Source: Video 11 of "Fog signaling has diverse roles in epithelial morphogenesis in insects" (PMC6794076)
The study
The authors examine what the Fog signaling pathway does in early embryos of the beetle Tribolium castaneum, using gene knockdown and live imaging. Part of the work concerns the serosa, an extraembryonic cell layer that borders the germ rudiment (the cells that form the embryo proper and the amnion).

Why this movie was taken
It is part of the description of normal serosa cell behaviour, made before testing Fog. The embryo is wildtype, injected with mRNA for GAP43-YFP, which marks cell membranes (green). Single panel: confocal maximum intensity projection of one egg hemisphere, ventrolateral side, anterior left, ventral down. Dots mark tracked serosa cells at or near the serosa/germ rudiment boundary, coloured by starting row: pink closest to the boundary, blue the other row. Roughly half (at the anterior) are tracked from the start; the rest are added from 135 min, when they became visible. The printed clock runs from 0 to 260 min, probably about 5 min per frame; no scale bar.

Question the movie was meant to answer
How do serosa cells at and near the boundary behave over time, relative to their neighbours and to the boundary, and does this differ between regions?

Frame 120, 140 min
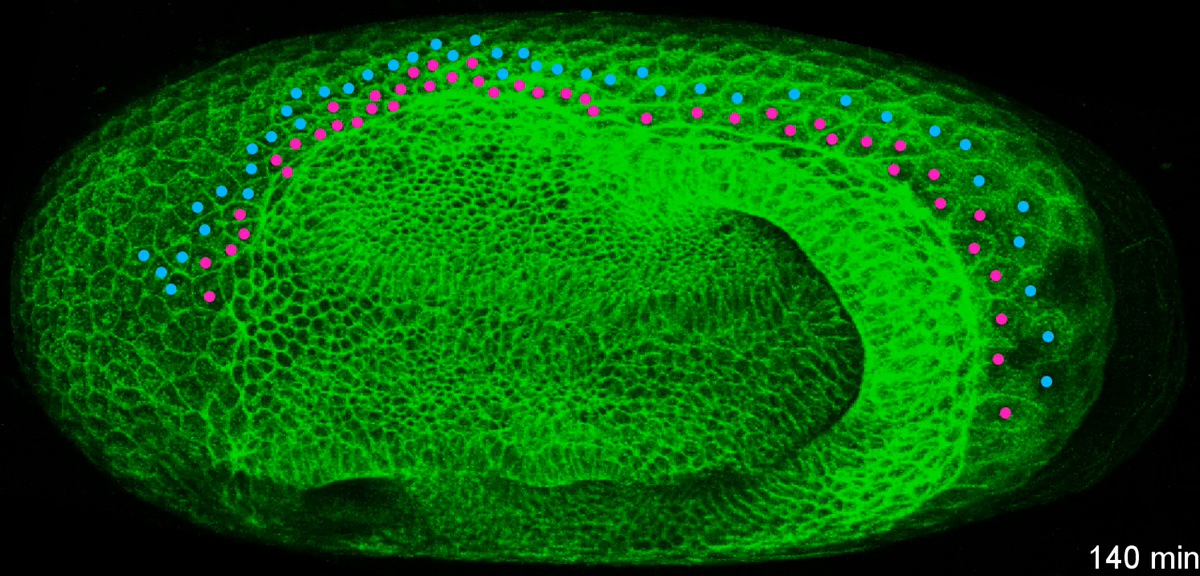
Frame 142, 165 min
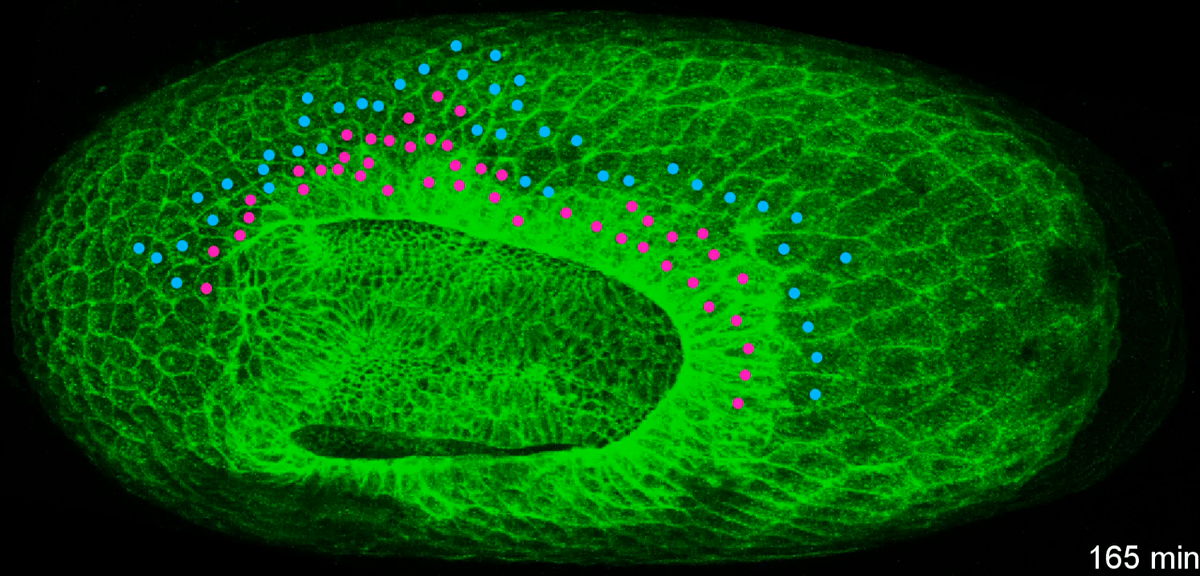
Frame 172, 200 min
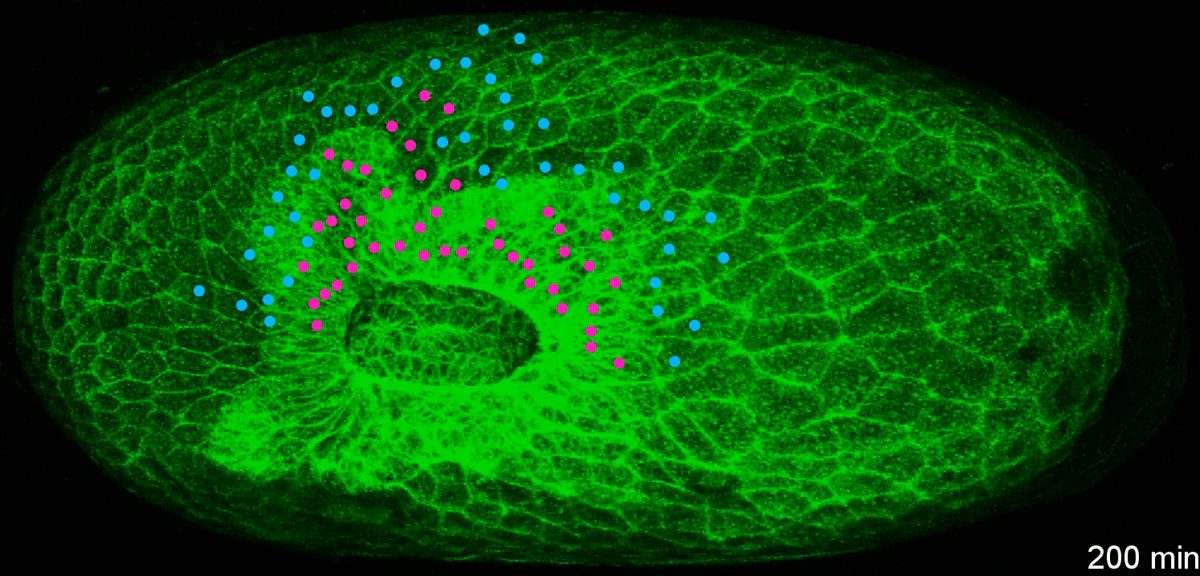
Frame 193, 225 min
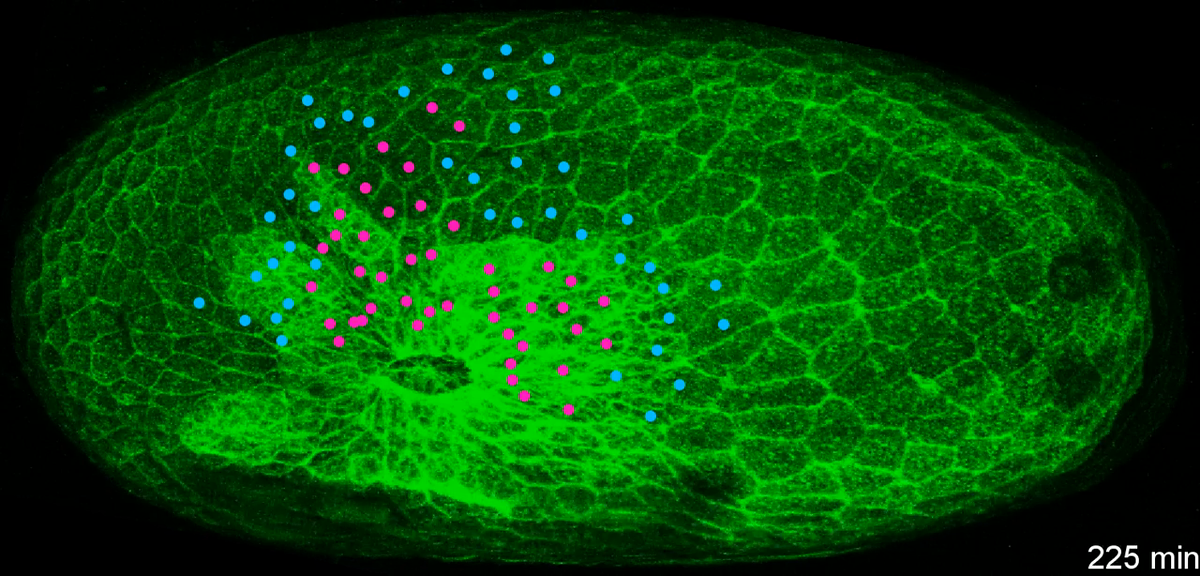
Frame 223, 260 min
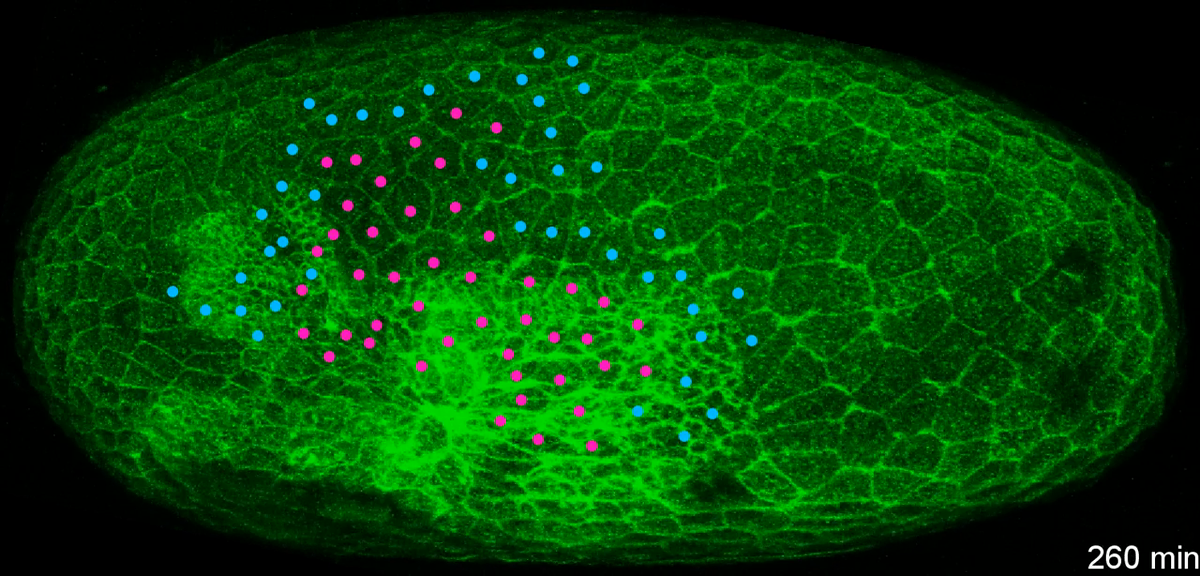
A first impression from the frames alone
Serosa partly recoils along the egg axis, apparently before the window has sealed. Seen: the farthest anterior tracked cells were carried posteriorly at 185-200 min. They start returning anteriorly at about 220-225 min, while the window is still an open oval, and recover roughly half their earlier travel by 260 min. Posterior tracked cells reverse toward the posterior from about 235 min. The head lobes shift anteriorly, and the posterior edge of the dense tissue below shifts posteriorly by a similar amount to the overlying serosa. Inference: since recoil starts before sealing, loss of rim tension at closure cannot be the whole cause. Early germband elongation, elastic recoil of stretched serosa, or lengthening of the whole egg content could contribute.

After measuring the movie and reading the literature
Some beetle egg-cover cells drift back before closure
In one beetle egg, a small group of front cells of the outer covering that had been swept backward began to drift forward again while the gap over the embryo was still open, but most of the covering's lengthening came as the gap sealed and afterward, while the embryo beneath was lengthening.

What counts against the finding comes first. Before the window seals, the covering as a whole shows no recoil beyond passive stretch. From 220 to 240 min the 87 tracked serosal cells spread along the egg by 2.3%, and the egg contents lengthen by 2.1%; only 3 of the 15 rearmost cells move farther than that predicts. The strong spread, 7.9% against 0.7%, comes at 240-260 min, as the slit disappears at 245-250. In two other tracked wild types the front cells do not return, though they were hardly displaced in the first place. No test of cause was possible: there are no cuts and no separable layers.

What survives is narrower. At the front, the foremost cell sat still until 185 min, was carried 65 px rearward, held until 220 min, then came back 34 px by 260. Of the 11 cells carried at least 40 px, 11 are net forward between 220 and 240 min, while the window is open, but only 5 of 11 by 5 px or more, and step-by-step direction is near chance for the 15 foremost until 250 min. By 260 min 10 of 11 have moved forward by at least 5 px. Half recovery holds for two cells. Specks outside the egg do not move, so this is not drift.

The rear of the egg contents begins to refill the gap beneath the shell at about 195-205 min, before any serosal reversal. That accounts for early rearward motion of posterior cells, but would push anterior cells rearward, not forward. Beneath the serosa, the head lobes advance and the germband rear retreats, each about twice as far as the seven cells over it, so the reader's 'similar amount' does not hold. Refilling (4 of 4 measured) and head-lobe return (4 of 4 by eye) occur in other wild types.

I favour refilling plus early germband extension with the serosa carried or relaxing, at about 55%. Elastic return at the front, and loss of rim pull at sealing for the late spread, remain live. The reader's logic that sealing is not the whole cause stands for the anterior group only.

The paper discusses intercalation and shows this movie at three stages. Refilling during window stages is already described. The small anterior turn before sealing was not found in print; it rests on 11 cells in one egg.

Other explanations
(1) Elastic return of anterior serosa after being suddenly pulled, about 20% as main cause of the anterior part. For: foremost cells still until 185, jump 65-90 px in 20 min, return about half. Against: lag of 10-25 min after the peak, slow return; Jain et al. found more fluid-like ventral serosa. Untested here.
(2) Loss of rim tension as the window narrows and seals, about 15% as main cause of the late strain (raised from under 5%). For: strain in excess of contents appears only in 240-260 min, as the slit seals at 245-250. Against as sole cause: 11 of 11 carried anterior cells are already net forward by 240, and 3 of 3 foremost by 245 by >=5 px. Rim pull may also weaken gradually before sealing.
(3) Contents lengthening alone, under 5%: sufficient for posterior motion and total strain in 220-240, wrong for anterior and for 240-260.
(4) Cell rearrangement or squamous spreading within the patch, about 5%; not separated from strain here.
(5) Stage drift or manual dot jitter, under 3% for the overall result; jitter of several px does limit single-step onset times. Egg roll cannot give opposite AP motion at two ends.

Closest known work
Nearest: PMC13569860 (opened, keyword passages). Same: posterior retraction of the blastoderm reverses through horseshoe and window stages, i.e. refilling with the window open; anteroventral cells attached to vitelline membrane; elongation onset listed shortly after closure. Differs: no serosal cell reversal in passages read.
PMC7645651, Jain 2020 (opened, keyword passages). Same tissue and stage: cells leave the rim and relax to hexagonal shape, laser-cut recoil, fluid-like ventral serosa. Differs: no spontaneous AP reversal in passages read.
PMC6047830, Benton 2018 (opened, keyword passages): germband extension, and germband and yolk pulsing and rotating within the serosa after closure. Differs: embryonic cells, after closure.
PMC11274815 (opened, keyword passages): nothing relevant found.
Left as new: only the forward turn of a small anterior serosal group before sealing, and a timing of serosal AP lengthening, in one egg. Muenster 2019 and Benton 2013 not opened.

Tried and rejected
Velocity-predicted dot linking made swaps; replaced by locally smoothed linking. Stage drift rejected with outside specks. My first claim that early positive AP strain at 225-230 marks serosal recoil was withdrawn: up to 240 it equals content lengthening. Head-lobe and germband edge detection jumps before 220-225 min, so earlier values are not used for distance. Pre-closure strain in Videos 10 and 13 is noisy and was not used.

